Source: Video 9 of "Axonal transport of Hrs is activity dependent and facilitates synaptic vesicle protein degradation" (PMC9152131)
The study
The authors use live imaging of cultured rat hippocampal neurons to study how Hrs, an early (ESCRT-0) component of the machinery that sorts membrane proteins for degradation, moves in axons, and to test whether neuronal activity and kinesin motor proteins influence this movement.

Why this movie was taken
It is one of a set of four comparing neurons that express a control shRNA or shKIF13A1, an shRNA against the kinesin KIF13A, each with vehicle or with drugs that raise firing (bicuculline/4-aminopyridine). This one is shKIF13A1 with DMSO vehicle (labelled Control). Neurons, 13-15 days in vitro, grow in microfluidic chambers that separate axons from cell bodies. EGFP-Hrs, shown in greyscale, marks Hrs-carrying vesicles, which appear as bright puncta along the axon. Single panel, widefield epifluorescence, 40x objective, one frame every 5 s, 50 frames, printed clock 0 to 245 s. No scale bar is visible in the frames supplied, and the caption does not say on which side the soma lies.

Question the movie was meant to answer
With KIF13A knocked down and no activity-raising drug, do Hrs puncta in the axon move, and if so how many, how far and in which directions?

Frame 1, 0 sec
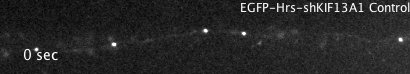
This axon, isolated from its cell body in a microfluidic chamber, carries Hrs, the ESCRT-0 protein that binds PI3P on early endosomes through its FYVE domain, captures ubiquitinated membrane proteins and recruits the later ESCRTs that sort them into multivesicular bodies for lysosomal degradation. Presynaptic terminals lie far from most degradative lysosomes, so the neuron has to bring this machinery to its synapses and send cargo back. Axonal microtubules point plus-end outward, so kinesins generally drive vesicles toward the tip and dynein drives them toward the soma. KIF13A, a kinesin-3 known from other cells to move endosomes, is the candidate motor here. It is targeted by shRNA, and no drug is raising firing, so the movie tests how much Hrs movement remains at baseline.

At the start, EGFP-Hrs is concentrated in five bright, well-separated puncta strung along a faintly labelled axon, with dimmer spots and haze between them. The weak shaft signal is probably cytosolic or sparsely membrane-bound Hrs, whereas each punctum is probably an endosome or a cluster too small to resolve, perhaps at a bouton. A single frame cannot tell parked vesicles from moving ones, and without the soma's side, any movement cannot yet be called anterograde or retrograde.

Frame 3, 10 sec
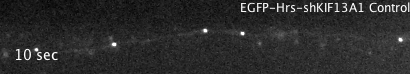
Most Hrs-carrying vesicles stay parked over these first 10 seconds. Four of the five bright puncta hold their places. The fourth, the right-hand member of the close central pair, stays put for 5 seconds and then shifts toward its partner by less than its own width. Because its neighbours do not move with it, drift of the whole field is unlikely.

Axonal vesicles on a sustained motor run typically travel around a micrometre per second, which would carry a punctum several of its own widths between frames. This small step is therefore not such a run. It could be a brief motor pull against a tether, or confined jiggling within a bouton, and only a continued shift the same way would point to transport. The stillness fits weak motor engagement at baseline, but without the control-shRNA axon it cannot be put down to loss of KIF13A. The dim spots vary too little against the noise to be followed as moving vesicles.

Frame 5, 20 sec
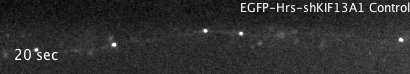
The Hrs vesicle on the right of the central pair keeps creeping toward its partner, while the other four bright vesicles stay essentially parked. It takes two similar small steps, each a fraction of its own width, in the same direction as its earlier shift. Its partner holds still, so the gap between them narrows slightly. This persistence weakens the idea of pure jiggling and favours slow directed movement, although a few steps could still line up by chance.

The pace is far below that of a free kinesin or dynein run. The vesicle is probably held back, perhaps by opposing motors, a tether to actin or a crowded stretch of axon. Slow sliding of the local cytoskeleton is another possibility. The direction relative to the soma is unknown, so neither motor type can be singled out. No dim spot can be followed as a travelling vesicle, so bright Hrs carriers remain mostly immobile at baseline.

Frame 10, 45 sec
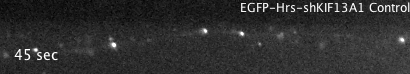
The Hrs vesicles remain parked for these 25 seconds, and the one creeping vesicle stops making progress. The right-hand member of the central pair holds its place for about 15 seconds, then edges slightly away from its partner. The far-right vesicle makes a similar small shift in the last 10 seconds, so part of this movement may be shared by the axon or come from a slight focus change, as the bright puncta also become smeared. This weakens my earlier reading of slow directed movement; confined wobble about an anchoring point now fits better.

The dim companion beside the second bright vesicle also stays put. A faint spot just off the axon line looks more compact but does not travel, and focus could explain that as well as Hrs gathering on a membrane. Hrs carriers here are probably tethered, or have motors that are not engaged. None makes a sustained run in either direction, though a dim vesicle could go undetected.

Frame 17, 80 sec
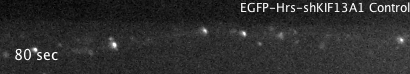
Nearly all the Hrs vesicles stay anchored for another 35 seconds, with tiny displacements and no run. The right-hand member of the central pair holds still for 30 seconds, then steps away from its partner by less than its own width in the last 5 seconds, continuing the reversal of its early creep. Over the same 5 seconds the far-right vesicle steps the opposite way, toward the pair, so drift of the whole field cannot explain both. My suggestion of shared movement therefore looks weaker, and separate wobble of each vesicle within its own confined site fits better.

Long holds broken by small steps could come from brief motor pulls against a tether, or from thermal motion in a crowded bouton. A faint signal trails beside the stepping vesicle and stays behind when it moves, so it is possibly a separate, dim Hrs carrier. The other dim spots stay put, including the off-axis one. Baseline Hrs movement remains minimal, with neither direction favoured.

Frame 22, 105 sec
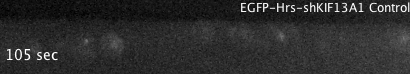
The Hrs vesicles make no run through 100 seconds, but the two outermost ones have crept. The far-right vesicle steps back away from the central pair by less than its own width at about 90 seconds, undoing its step at 80. That returns it to the place it had already reached by 70 seconds, more than half a width from its start, so a brief inward excursion lies on top of a slow outward creep. The first vesicle has edged the other way along the axon by a similar amount since the start. Pure wobble explains neither well; weak motor pull against a tether, or slow stretching of the axon, is possible. The right-hand member of the pair keeps the position it reached at 80 seconds.

At 105 seconds all five bright vesicles spread into dim discs near their existing positions within one frame, so this is a focus shift, not Hrs leaving endosomes or vesicles departing. Two weaker spots, one just left of the second bright vesicle and one right of the central pair, stay comparatively sharp. Both sit where faint signal already lay, so they are probably Hrs carriers at another depth, perhaps in a neighbouring axon, and not new arrivals. Some of the earlier dim haze may therefore have been out-of-focus vesicles instead of diffuse Hrs. Movement cannot be judged in this last frame.

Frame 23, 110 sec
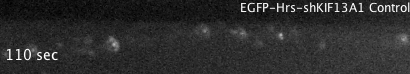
The Hrs vesicles are still at their sites. As focus partly returns, the bright puncta reappear where they were before the blur, which supports the earlier reading that no Hrs came off its endosomes and no vesicle left. No punctum makes a run, and small steps cannot be judged while focus is changing.

The spot just left of the second bright vesicle, compact at 105 seconds, is now only faint haze, so it probably lies at another depth and did not move away. The spot right of the central pair stays compact and brightens in place, fitting a stationary Hrs carrier at an intermediate depth. The second bright vesicle shows a bright core with a partial arc beside it. This could be several Hrs endosomes clustered at one site, perhaps a bouton, but an out-of-focus ring would look similar, so it is not evidence of an enlarged endosome.

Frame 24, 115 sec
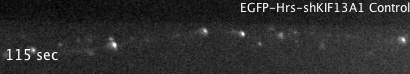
All five bright Hrs vesicles are back in view, and none left or made a run while the focus was off. The right-hand member of the central pair is the one that clearly moved: compared with its place just before the blur it now lies about half its own width nearer its partner, partly undoing its step at 80 seconds. The other four sit within a small fraction of a width of their earlier places. This back-and-forth over half a width fits a vesicle that is held loosely at one site, or pulled alternately by opposing motors. With focus regained, each punctum is sharp again, and their sudden brightening reflects focus and not fresh Hrs recruitment.

The second bright vesicle now separates into one compact punctum and a dim neighbour, the companion seen earlier. The partial arc has gone, so it was probably an out-of-focus halo. Two Hrs carriers sitting side by side therefore fit better than a larger cluster or an enlarged endosome, and they have stayed together throughout, as expected if both are held at one site, perhaps a bouton.

The spot right of the central pair has softened in place, while the off-axis spot between them is compact again. This supports stationary carriers at different depths. Baseline Hrs transport remains undetectable here in either direction, although dim carriers could have moved unseen during the blur.

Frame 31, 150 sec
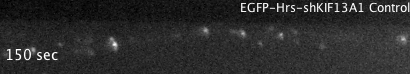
The Hrs vesicles stay anchored for another 35 seconds: all five bright puncta keep their sites, and none makes a run or a lasting step. Even the right-hand member of the central pair, which had crept and then reversed, now holds still, as does the faint signal trailing beside it. This fits vesicles that are tethered or whose motors are disengaged.

Most bright puncta soften and dim gradually after about 120 seconds, while the spot just right of the pair becomes more compact. These opposite changes point to slow focus drift between depths, not Hrs leaving its endosomes, although some bleaching could add to the dimming. The second bright vesicle and its companion blend into an arc at 140 to 145 seconds, then partly separate by 150. The arc's return with defocus favours two neighbouring carriers over a fusing or enlarged endosome.

Baseline Hrs transport remains undetectable in either direction, but the knockdown's contribution still cannot be judged without the control-shRNA axon.

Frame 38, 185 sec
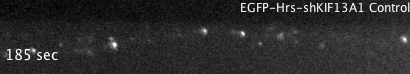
The Hrs vesicles make no run over another 35 seconds, and four of the five bright puncta end at their established sites. The far-right vesicle takes a small lasting step, ending a little under half its own width farther from the central pair. It makes most of that shift at about 155 to 170 seconds, before focus returns, and keeps the new place once it is sharp again, so a change in the blurred outline does not explain it. It has been creeping this way, with reversals, since the start. Slow pulling by a motor against a tether, or stretching of this stretch of axon, now fits it better than wobble about a fixed point, though the pace is far below a motor run.

The bright puncta stay soft until about 170 seconds, then sharpen and brighten together by 180, while the spot right of the pair spreads in place. This recovery shows that the earlier dimming was mostly focus, with bleaching contributing little, and that Hrs stayed on its endosomes. The second vesicle and its companion separate again, further supporting two neighbouring carriers held at one site.

Faint specks between the second and third bright vesicles become slightly clearer, but they trace no path. Tethering still fits most of this baseline stillness; KIF13A's share remains unresolved.

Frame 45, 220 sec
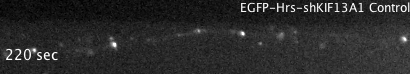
The Hrs punctum that had been the steady left-hand member of the central pair starts to move and leaves part of its signal behind. It holds until about 200 seconds, has begun to shift by 205, is dimmer and spread along the axon by 210, and by 220 its peak lies about one and a half of its own widths away from its old site, toward the second bright vesicle. Faint signal persists at the old site itself. The other four bright vesicles stay sharp and anchored, so field drift or general defocus cannot explain this.

The movement proceeds in one direction over about four frames, roughly one width every 12 seconds, far slower than a free motor run. A cluster of endosomes may have loosened, with one member pulled away by a motor while another stayed anchored, or a single carrier may have divided. Partial loss of Hrs from the membrane, or some members leaving focus, could account for the dimming. The adjoining axon shaft looks clearer at 220 seconds, so local axon movement remains an alternative. This is the largest displacement so far, but it is short of a sustained run, and its direction relative to the soma is unknown.

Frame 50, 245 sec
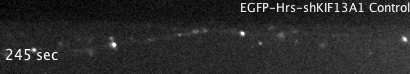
The Hrs punctum that started moving at 205 seconds ends as two separated groups, one left at the old site and one carried away from it. The moving part pauses from about 220 to 235 seconds, then edges on, so that by 245 seconds it lies about two and a half punctum widths from where it began and itself looks like two close weak spots. The rear spot has not moved from the old site. This fits a loosened cluster of small Hrs endosomes, or a divided carrier, with one part slowly pulled along while the other stays tethered. The pieces together hold less signal than at 200 seconds, by about a quarter, while the partner's is steady, so some Hrs release from the membrane or a change of focal depth is likely too. A dim spot nearer the second bright vesicle was already there and stays put but brightens, as does the shaft beside it, so it is not a fragment seen travelling; sharper local focus or added Hrs could explain the brightening.

The other four bright vesicles remain anchored to the end. In this axon, baseline Hrs movement amounts to small creeping steps and one slow local separation, with no sustained fast run detected in either direction. Whether KIF13A loss contributes requires the control-shRNA axon; its role in activity-driven movement requires the drug-treated ones.

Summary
Hrs binds early endosomes and starts sorting ubiquitinated membrane proteins for degradation, so a neuron must supply it to distant synapses by motor transport along axonal microtubules. In this KIF13A-knockdown axon at baseline activity, Hrs carriers mostly stayed anchored. Until 200 s the five bright puncta made only small, slow shifts. The right-hand member of the central pair crept toward its partner by 20 s, moved back by 80-95 s, and had returned about half a width by 115 s. The first and far-right puncta each crept about a width, in opposite directions. Focus loss at 105 s blurred all five, but they reappeared by 115 s, so Hrs had stayed on its endosomes. The one clear rearrangement came at 205-245 s, when the left-hand member of the pair dimmed and separated: part stayed at the old site, and part moved about two and a half widths away. Tethers, disengaged motors or opposing motors could all explain the stillness.

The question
The movie answers this partly. None of the five bright Hrs puncta made a sustained fast run, and no dim spot could be followed along the axon. The far-right punctum ended roughly 1.2 of its widths farther from the central pair. The first ended a little under one width the other way, and part of the left-hand member of the pair moved about 2.5 widths that same way over 40 s. No common direction emerges, and without the soma's side none can be called anterograde or retrograde. Dim carriers could have moved unseen, especially around 105-110 s. In the study's control-shRNA vehicle movie, sampled at the same rate, one bright punctum travels about five widths away from the soma, mostly at 105-140 s, while most others stay parked; so longer moves are detectable with this sampling, and stillness is common even without the knockdown. One axon per condition cannot show that KIF13A loss caused the difference. Most vesicles carrying another ESCRT protein, CHMP2b, are also stationary at baseline in similar neurons (PMC11871287).

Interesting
1. The left-hand punctum of the central pair separated into a stationary part and a slowly moving part (205-245 s). A cluster of Hrs endosomes may have loosened, or one carrier may have divided; the loss of about a quarter of its signal could be focus or Hrs release. I am fairly confident of the separation, unsure of its cause. Fast confocal stacks with a second endosome marker, such as Rab5 or a PI3P probe, would separate these.

2. The second bright punctum and its dim companion stayed together from the start to the end. They may be neighbouring endosomes held at one bouton; in related work most Hrs puncta lie at presynaptic sites (PMC11871287). I am fairly confident they are two objects, less so about the site. A presynaptic marker and super-resolution imaging would test it.

3. The first and far-right puncta crept apart by about a width each, the far-right one through partly reversed steps, while nearby dim spots stayed put. This could be slow transport under tether, or local axon stretching. I am fairly confident of the shifts, since field drift is excluded, but not of the cause. An axon-fill or mitochondrial marker would reveal stretching; actin or dynein perturbation would test tethering and motor pull.

